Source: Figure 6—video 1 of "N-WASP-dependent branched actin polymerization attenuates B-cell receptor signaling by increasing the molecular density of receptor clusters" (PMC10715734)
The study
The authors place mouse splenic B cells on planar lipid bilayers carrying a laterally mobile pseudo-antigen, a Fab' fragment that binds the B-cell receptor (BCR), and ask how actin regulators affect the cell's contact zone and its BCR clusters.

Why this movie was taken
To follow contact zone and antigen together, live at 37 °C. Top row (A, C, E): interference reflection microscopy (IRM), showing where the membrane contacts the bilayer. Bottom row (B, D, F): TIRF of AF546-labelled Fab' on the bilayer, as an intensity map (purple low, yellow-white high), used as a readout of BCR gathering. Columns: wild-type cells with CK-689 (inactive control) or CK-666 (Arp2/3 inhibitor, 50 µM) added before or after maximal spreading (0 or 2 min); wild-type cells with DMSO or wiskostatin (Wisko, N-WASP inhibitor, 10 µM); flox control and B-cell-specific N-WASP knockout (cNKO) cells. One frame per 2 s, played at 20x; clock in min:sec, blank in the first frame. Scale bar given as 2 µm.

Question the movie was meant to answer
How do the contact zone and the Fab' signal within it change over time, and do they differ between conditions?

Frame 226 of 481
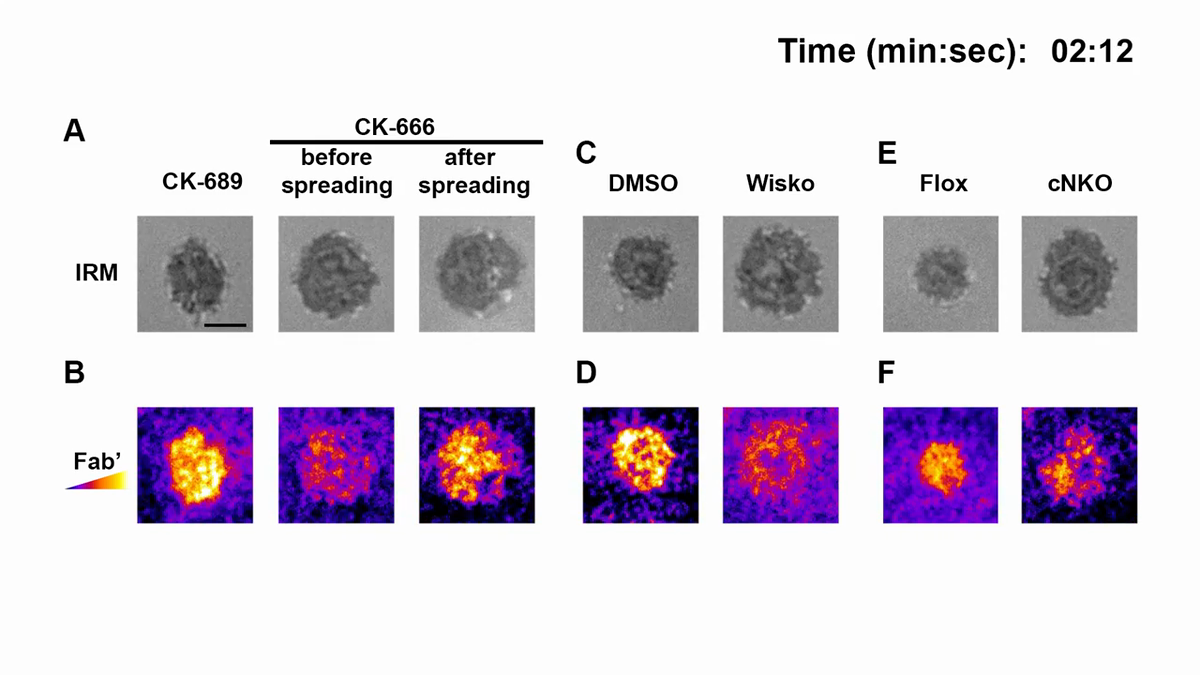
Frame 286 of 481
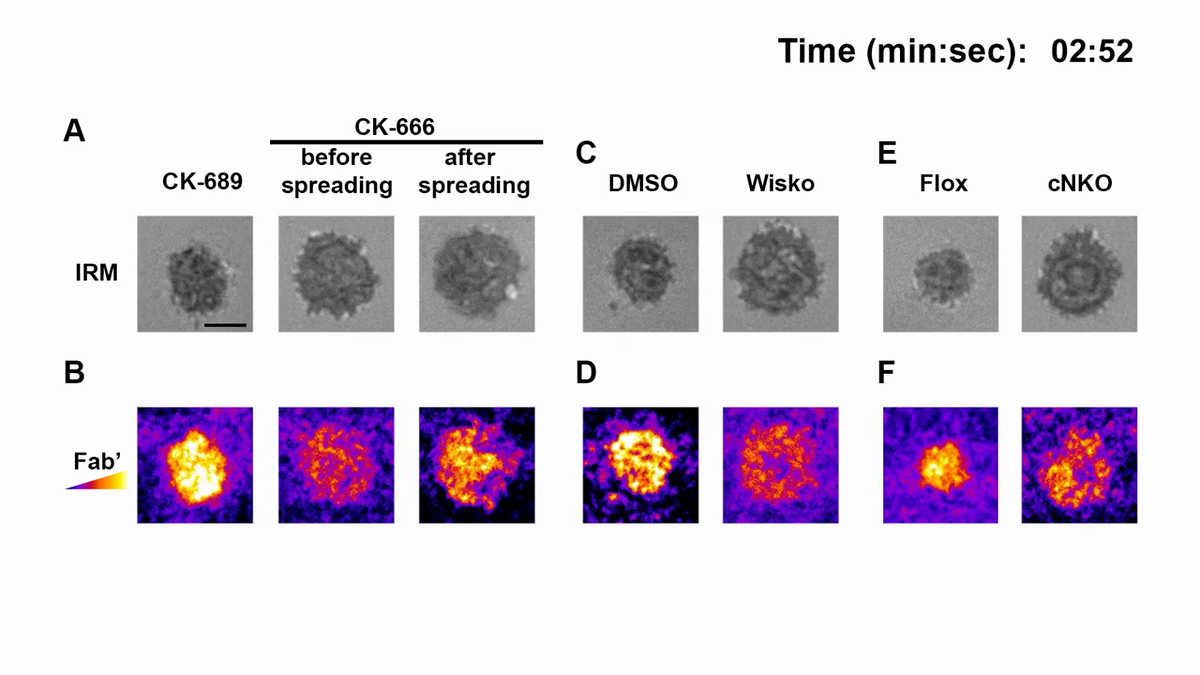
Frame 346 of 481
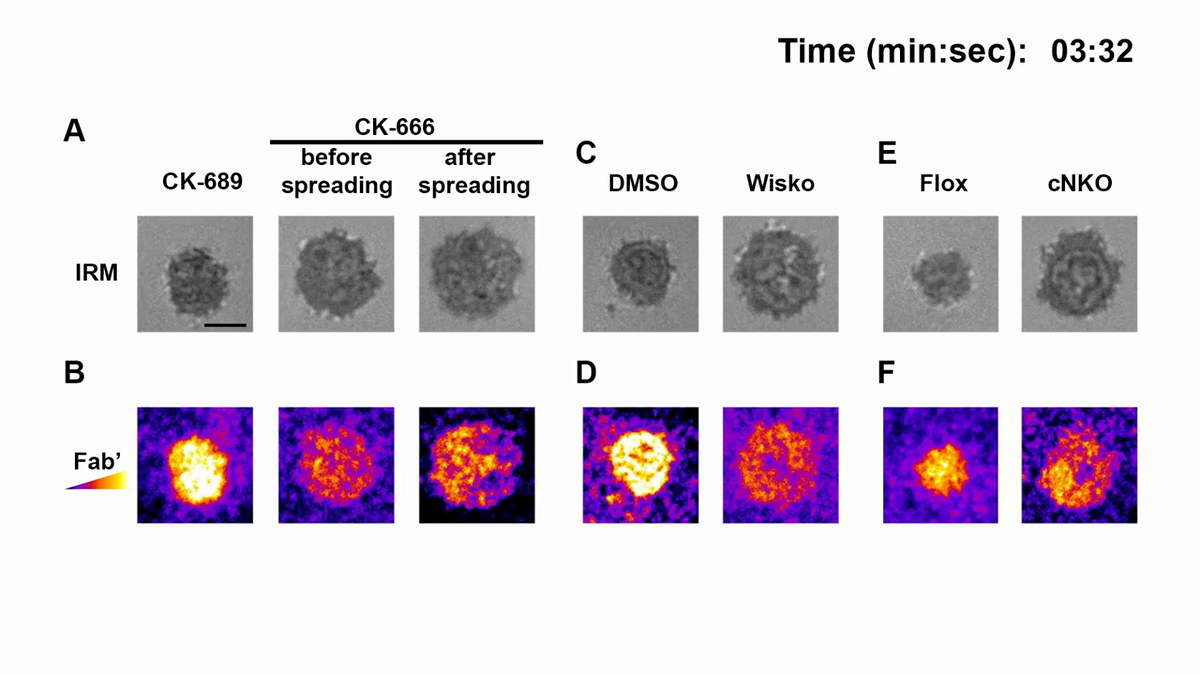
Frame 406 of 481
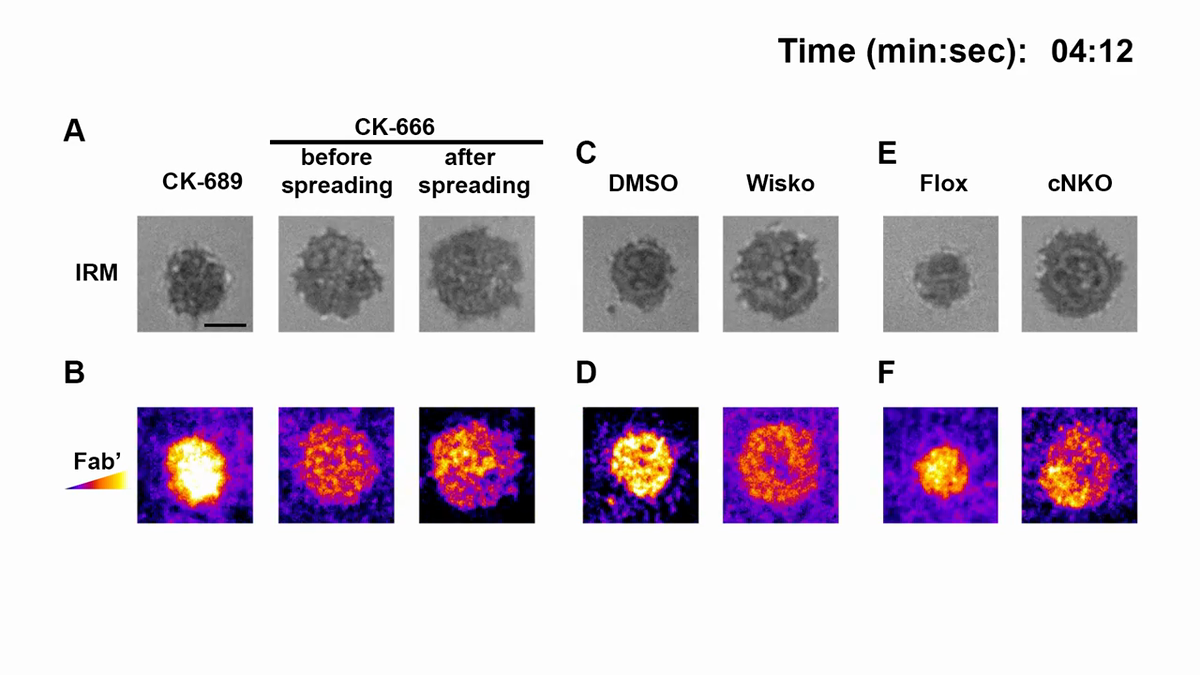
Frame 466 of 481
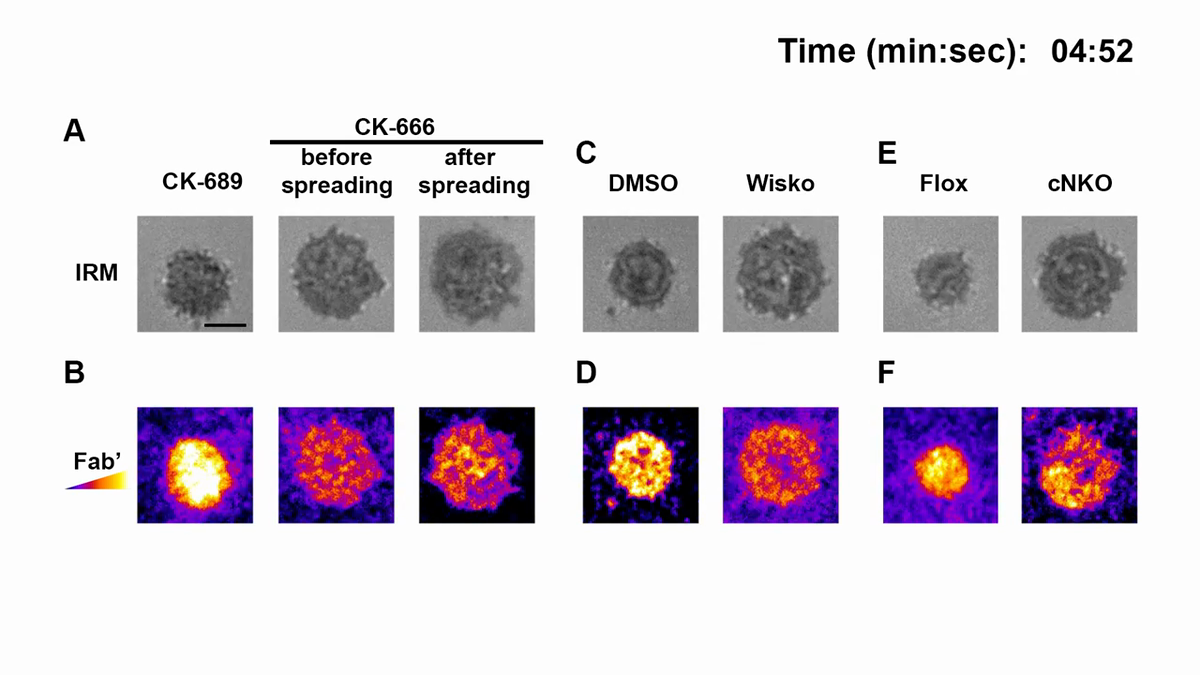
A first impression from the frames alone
A dense antigen network loosens after CK-666, as if gathered clusters need continued Arp2/3 activity to stay packed. Frames: before the drug and within seconds of it (about frames 205 to 226), the Fab' network is bright with near-saturated patches. By frames 368 to 478 the contact is larger, the brightest patches have mostly gone, and Fab' is spread more evenly. The background describes a test of whether clusters form or contract, but this cell looks as if partly condensed antigen relaxes again. Inference: branched actin may hold clusters together as well as bring them together. Alternatives are dilution by the still-growing contact, photobleaching (the surrounding bilayer also darkens) and display scaling. The cell was already widening before the drug.

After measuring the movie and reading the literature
Antigen dims, but the 'pre-drug' baseline was mistimed
In the single cell shown, the antigen network does dim and even out as the contact grows, but the drug was probably added about 80 seconds before the supposed 'before drug' frames and antigen kept brightening under it, so the movie does not show that the drug loosens packed antigen; why this cell dims is not settled.

A B cell meeting mobile antigen spreads, then normally contracts and concentrates the antigen. The first reader saw one cell, given CK-666 'after spreading', whose dense antigen network became broader and duller, and suggested that branched actin keeps clusters packed.

The tests that would settle this cannot be run here: there is one such cell, its display is clipped, bleaching is uncorrected, and no control compound is added at the same moment.

The change in appearance is there. From frame 207 to 468 the contact grows 27%, raw mean falls 18% and the brightest 5% falls 25%; this is the only panel of seven where either falls. But raw total is flat while the surrounding bilayer fades to black. After subtracting a fitted background, mean density is level, total rises, and the bright end falls by 2-16% depending on which reference frame is used. The fit is unreliable late.

The main fault is the baseline. The reader took frames 205-226 as the moment of drug addition. The Methods count 2 min from adding cells, which need 1-1.5 min to land, whereas the movie starts at first contact. Figure 4E marks a '2 min' addition at about 67 s on its kymograph, at an image break followed by loss of inner actin. The present cell, recognised in Figure 2-video 1 by its IRM image, shows that sequence at 0:42: focus lost, IRM step, inner-actin contrast down. I infer addition there, about 90% likely. Antigen then kept brightening for about 80 s, and it later dimmed while inner-actin contrast recovered. Prompt release of clusters does not fit.

Why this cell dims remains open. Several results oppose a purely ordinary account. Three of three other non-contracting cells widen yet brighten, so dilution alone fails. The DMSO bilayer also darkens without loss at the bright end, so bleaching alone fails. Patches chosen as brightest lose 25% here and 21% in DMSO, but 5 of 6 comparators keep them. A combination of bleaching, weak supply and growth is my best account, about 60%; a slow drug effect is about 15%.

The paper reports weaker accumulation after CK-666 at 2 min (Figure 6E, I) and less antigen per cluster at 7 min (Figure 7I). It stops plotting at 150 s and claims no loosening. The cage-maintenance idea is already in print. What is left as new is one unexplained late decline.

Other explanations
1. Sustained Arp2/3 inhibition slowly loosens gathered clusters, delayed by over a minute (about 15%). For: raw dimming in this cell only; bright-patch loss beyond 5 of 6 comparators. Against: the CK-666-before cell shows raw p95 +12% and patches -6%; no antigen lost in total; inner-actin contrast recovers (0.08 to about 0.12) while Fab' dims.
2. Immediate release on addition, as first written (about 5%). Against: antigen brightened after the probable addition; even if addition was at 2:00, p95 also peaks in a brief spike there.
3. Bleaching or baseline drift alone (about 15%). For: steepest bilayer loss of the panels. Against: DMSO; gain and camera offset unknown.
4. Cell-specific behaviour unrelated to drug, or internalisation/focus change (about 5%). IRM sharpness is steady after frame 210 and total is not lost.
Timing rival: addition at 2:00 of the movie clock (about 10%). For: a second IRM brightening at frames 216-270. Against: no actin loss there, Methods and Fig 4E.

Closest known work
Nearest: PMC10715734 (source, opened): CK-666 at 2 min slows accumulation and leaves less Fab' per cluster at 7 min. What would be left as new is only a within-cell decline after 150 s, seen in 1 cell and unexplained.
PMC6591008 (passages opened): Arp2/3 needed for BCR-antigen coalescence, 1 h pretreatment; its discussion already proposes actin cages maintain microclusters, citing Treanor 2011 (not opened) for diffusion under latrunculin A.
PMC6978525 (passages opened): CK666 lowers BCR mobility, which does not favour free dispersal.
PMC3818172 (passages opened): N-WASP loss blocks central cluster merger; not acute.
PMC6917489 (passages opened): CK666 on attached B cells removes actin foci; no antigen loosening in passages read.
PMC9047714 (passages opened): myosin II loss prevents contraction and alters clustering.

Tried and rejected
Dilution alone: rejected, 3 of 3 other widening cells brighten. Normal patch exchange as the explanation: weakened, only 1 of 6 comparators (DMSO) fades similarly; my first draft overstated this. Bleaching size: not recoverable under clipping. Frame 207 as sole baseline: replaced by four references because of a spike. Fine contrast loss: none relative to raw mean. Actin-Fab' local correlation in the same cell: weak, sign-changing. Second 'after' cell: none, reused.

